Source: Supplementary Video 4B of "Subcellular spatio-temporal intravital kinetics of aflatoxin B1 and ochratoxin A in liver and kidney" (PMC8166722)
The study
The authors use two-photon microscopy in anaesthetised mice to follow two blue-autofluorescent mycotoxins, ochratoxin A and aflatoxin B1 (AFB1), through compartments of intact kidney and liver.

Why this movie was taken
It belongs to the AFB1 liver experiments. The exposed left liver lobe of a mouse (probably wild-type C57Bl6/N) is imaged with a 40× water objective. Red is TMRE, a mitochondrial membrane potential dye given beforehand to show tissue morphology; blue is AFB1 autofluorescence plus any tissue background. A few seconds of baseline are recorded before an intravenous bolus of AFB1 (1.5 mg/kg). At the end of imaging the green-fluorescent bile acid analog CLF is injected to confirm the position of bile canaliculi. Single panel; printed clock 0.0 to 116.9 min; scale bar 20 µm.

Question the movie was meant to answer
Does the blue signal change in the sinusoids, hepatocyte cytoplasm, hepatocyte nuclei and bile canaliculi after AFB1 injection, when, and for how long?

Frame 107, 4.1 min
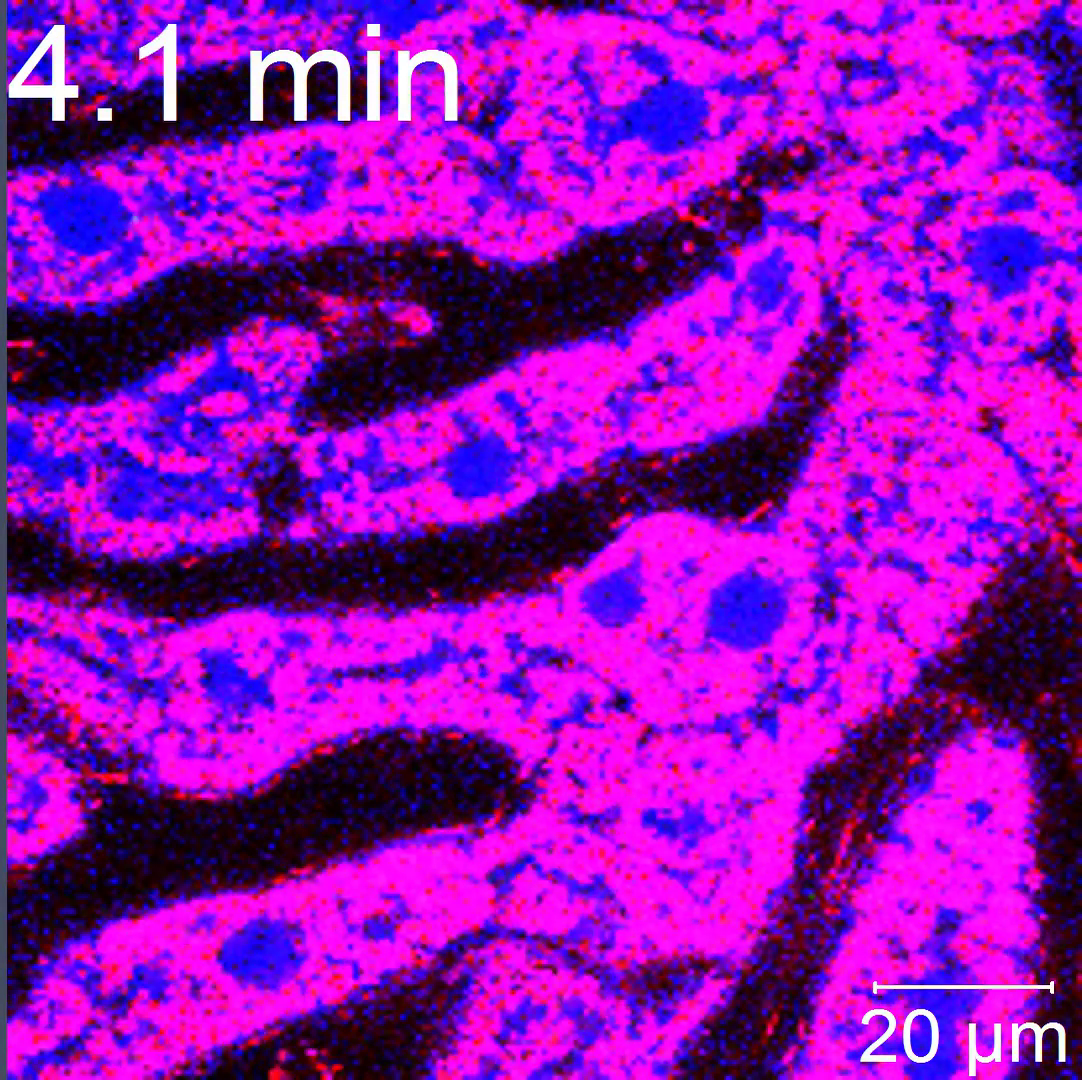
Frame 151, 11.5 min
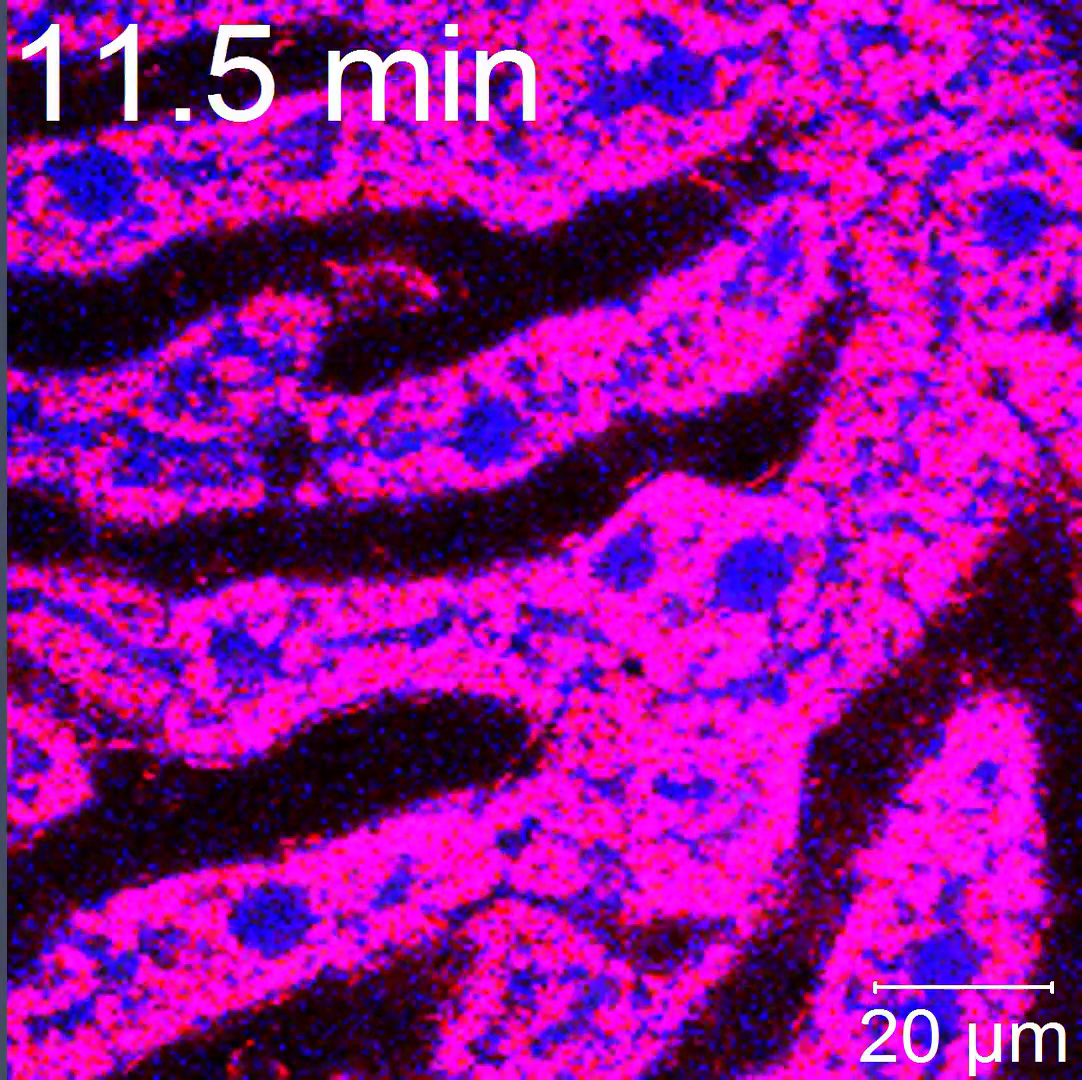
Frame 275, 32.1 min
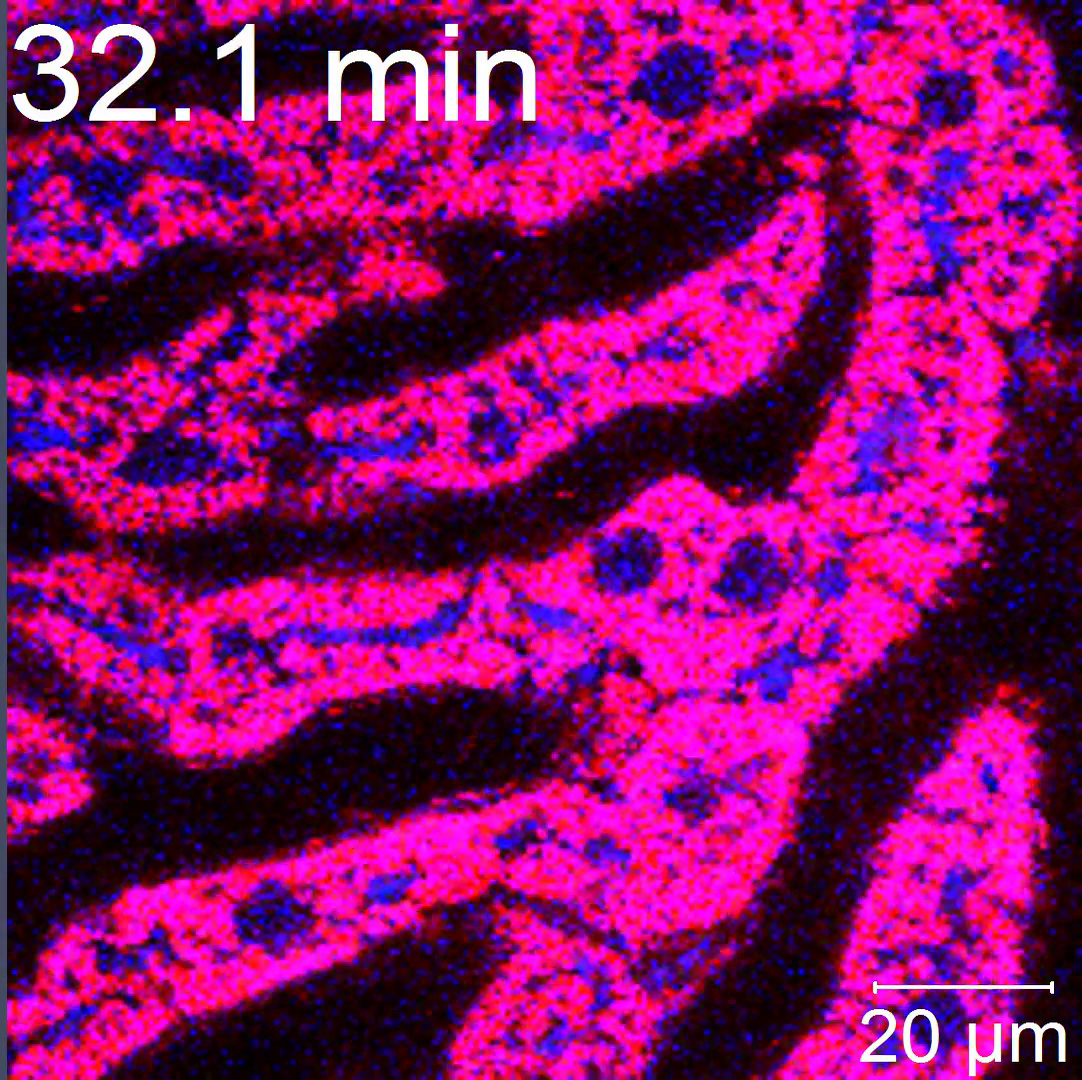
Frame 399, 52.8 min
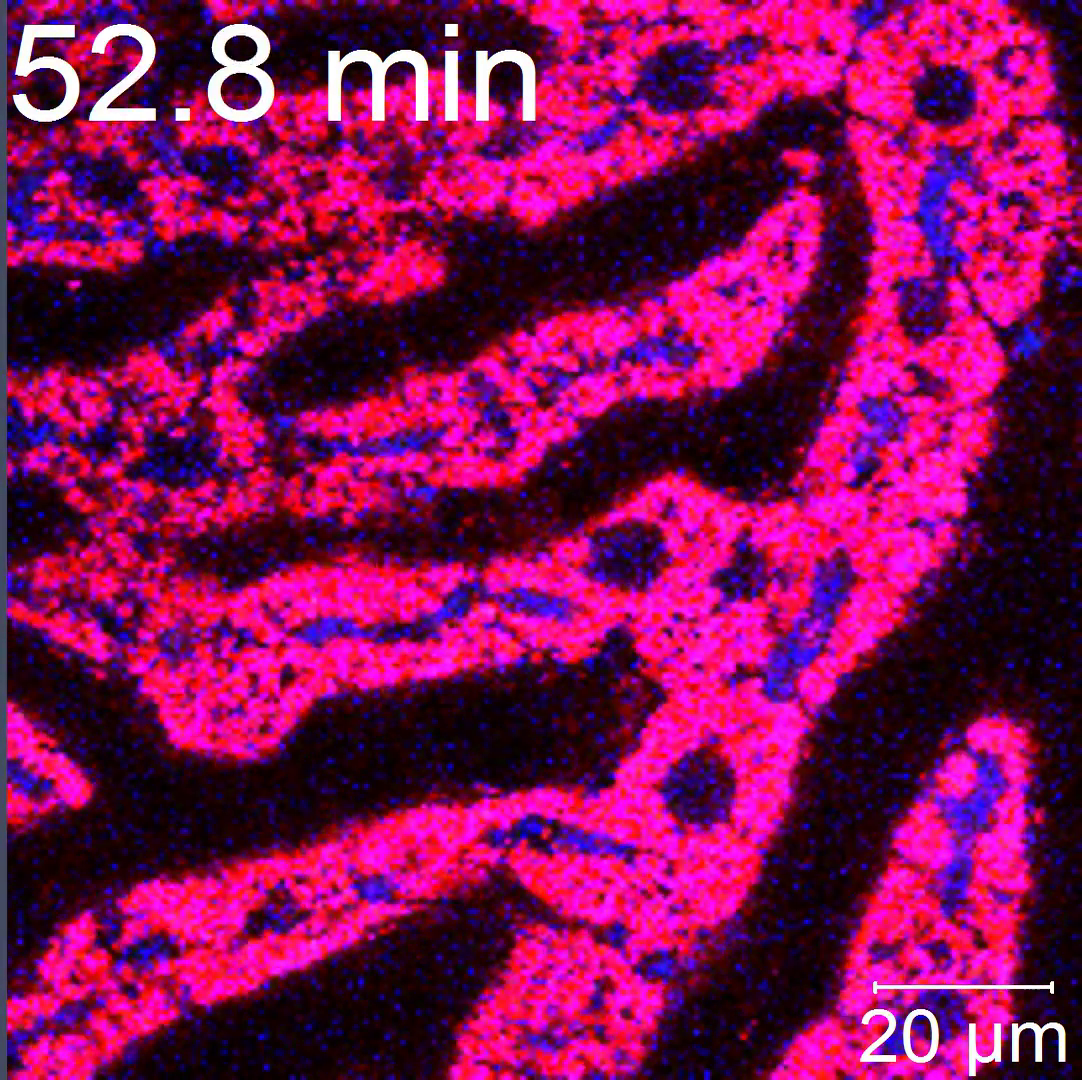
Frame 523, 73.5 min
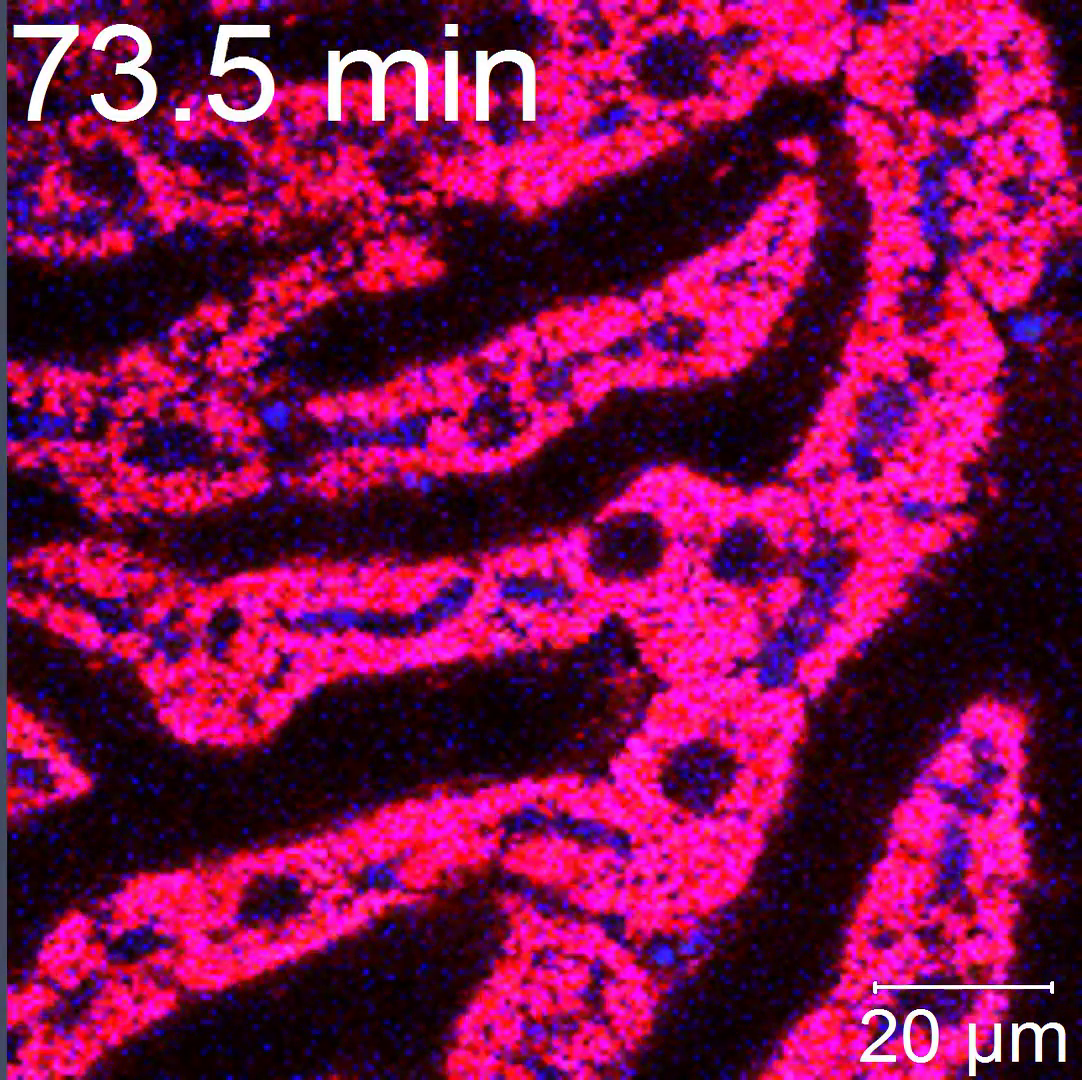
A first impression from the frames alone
Toxin filling changes sharply between neighbouring hepatocytes on a shared sinusoid, in both pulses. Seen: at 0.9 min the hepatocyte right of the pocket is saturated in the AFB1 channel while the left one is still partly TMRE-dominated. At 106.1 to 107.1 min the same contrast returns, with the change near the pocket, and by 108.0 min the left cell has largely caught up. Both cells border what appears to be one continuous sinusoid. Inference: slow perfusion alone should give a gradient along the vessel, although a broader left-to-right gradient is present as well. The sharp part could be a stable cell-specific difference in intracellular binding, membrane uptake or metabolism, or the left cell may be fed from another vessel out of plane. The left cell also looks sparser in TMRE, so it may differ in mitochondrial content or zone. This weakens the perfusion-only explanation in the notes.

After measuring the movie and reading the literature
Toxin filling fades smoothly between neighbouring liver cells
Two neighbouring liver cells look as if one takes up aflatoxin much later than the other, but the measured delay at their border is no larger than at many other places in the field, part of the edge was there before injection, and the toxin fills the tissue gradually from the presumed incoming-blood side.

What could not be tested comes first: there is no plasma dextran, 3D stack or zonation staining, and blue is clipped 8-bit display data. The claim concerns one border between two hepatocytes, in one mouse, over two pulses.

In raw blue, the cell left of the TMRE-dark pocket lags the right one in both pulses. Part of that edge predates the toxin: the right cell is brighter by 12 grey levels before pulse 1 and by 21 before pulse 2, against 22-35 at the height of the contrast.

Timing was then measured against each site's own baseline. The left cell is later in all 12 settings, by 0.6-1.8 frames in pulse 1 and 5.6-10.5 in pulse 2, at about 1 s per frame. Is that a step peculiar to this border? The same measurement at other positions in four plates equals or exceeds it at 6-24 of 51-55 places in pulse 1 and 3-19 of 42-48 in pulse 2. Linear-plus-step fits find no late left cell beyond the trend in pulse 2 and about 1 frame in pulse 1; artificial delays of 10 and 20 frames were recovered. Against this reading, the border delay's interval excludes zero in 9 of 12 settings, one setting is near the placebo extreme (3 of 42), and some local boxes look step-like. A cell-specific extra delay up to about 3 s or 16 s therefore remains possible, but this movie gives no good reason to infer it.

The wider gradient is well seen. In the wide view of the same recording, filling spreads from the TMRE-bright, presumed periportal, centre in both pulses; one independent recording, Video 5, shows the same order.

Its cause is inferred. In pulse 2, CLF reaches both stretches of the shared sinusoid within about 8 s, and field-wide its half-rise shifts 18 frames while tissue AFB1 shifts 79. This fits removal of AFB1 by upstream cells and argues against plasma transit alone, as the reader suspected. Separate injections, possible stray light in the lumen and zonal affinity limit the inference.

The source already plots and tabulates the later pericentral peak (Fig 5, Table 3), although the passages read discuss clearance. A lobule model predicts periportal-first filling at high uptake. What is left as new is an arrival map and a CLF comparison from one field. The second blue pulse, rising before CLF, is not described for liver in the passages read.

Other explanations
1. Stable cell-specific uptake, binding or metabolism: about 15%. For: left later in 2 of 2 pulses, interval above zero in 9 of 12 settings, lower baseline blue. Against: equal or larger delays elsewhere in the same plate and others; later rise equal or larger on the left. An extra delay up to about 3 s (pulse 1) or 16 s (pulse 2) is not excluded.
2. Separate, late vessel out of plane: about 5%. For: no 3D data. Against: CLF reaches both stretches of the visible shared sinusoid within about 8 s; this does not test a vessel above or below.
3. Optical only (depth, partial volume, clipping): about 5% alone. It explains the pre-injection part of the edge but not the field-wide arrival gradient.
4. For the gradient itself, zonal affinity or metabolism instead of upstream extraction: not separable, because TMRE class and distance along flow go together.

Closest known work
PMC8166722 (source, opened): nearest. Same: periportal peaks before pericentral (Table 3, Fig 5). Left as new: only an arrival map, a border test and a CLF comparison, all from one field.
PMC6136710 (opened at matching passages): virtual lobule; a pulse in the pipe model is preferentially periportal at high uptake rates, then uniform, then pericentrally high. Same order; differs as a generic simulation.
PMC4778290 (opened at matching passages): lattice model of lobular drug elimination; framework only.
PMC11579514 (opened): bile acid probe imaging; no match for the zonal terms searched.
PMC10902380 (not opened, abstract opening only): zonal mitochondria; bears on TMRE.

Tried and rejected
T50 scaled to each bin's own peak: biased by clipping. Brightness-only step fits: dominated by baseline and gradient; they gave residuals opposite in sign to the visible edge. Raw profiles do show a visible edge near x = 300. The earlier statement that local boxes show the border change equal to the within-cell change was too strong and is withdrawn: it holds for one mask and threshold in pulse 2, not for all. It is replaced by the placebo ranking. Searches for neighbour-level AFB1 uptake or arrival fronts found only the source.

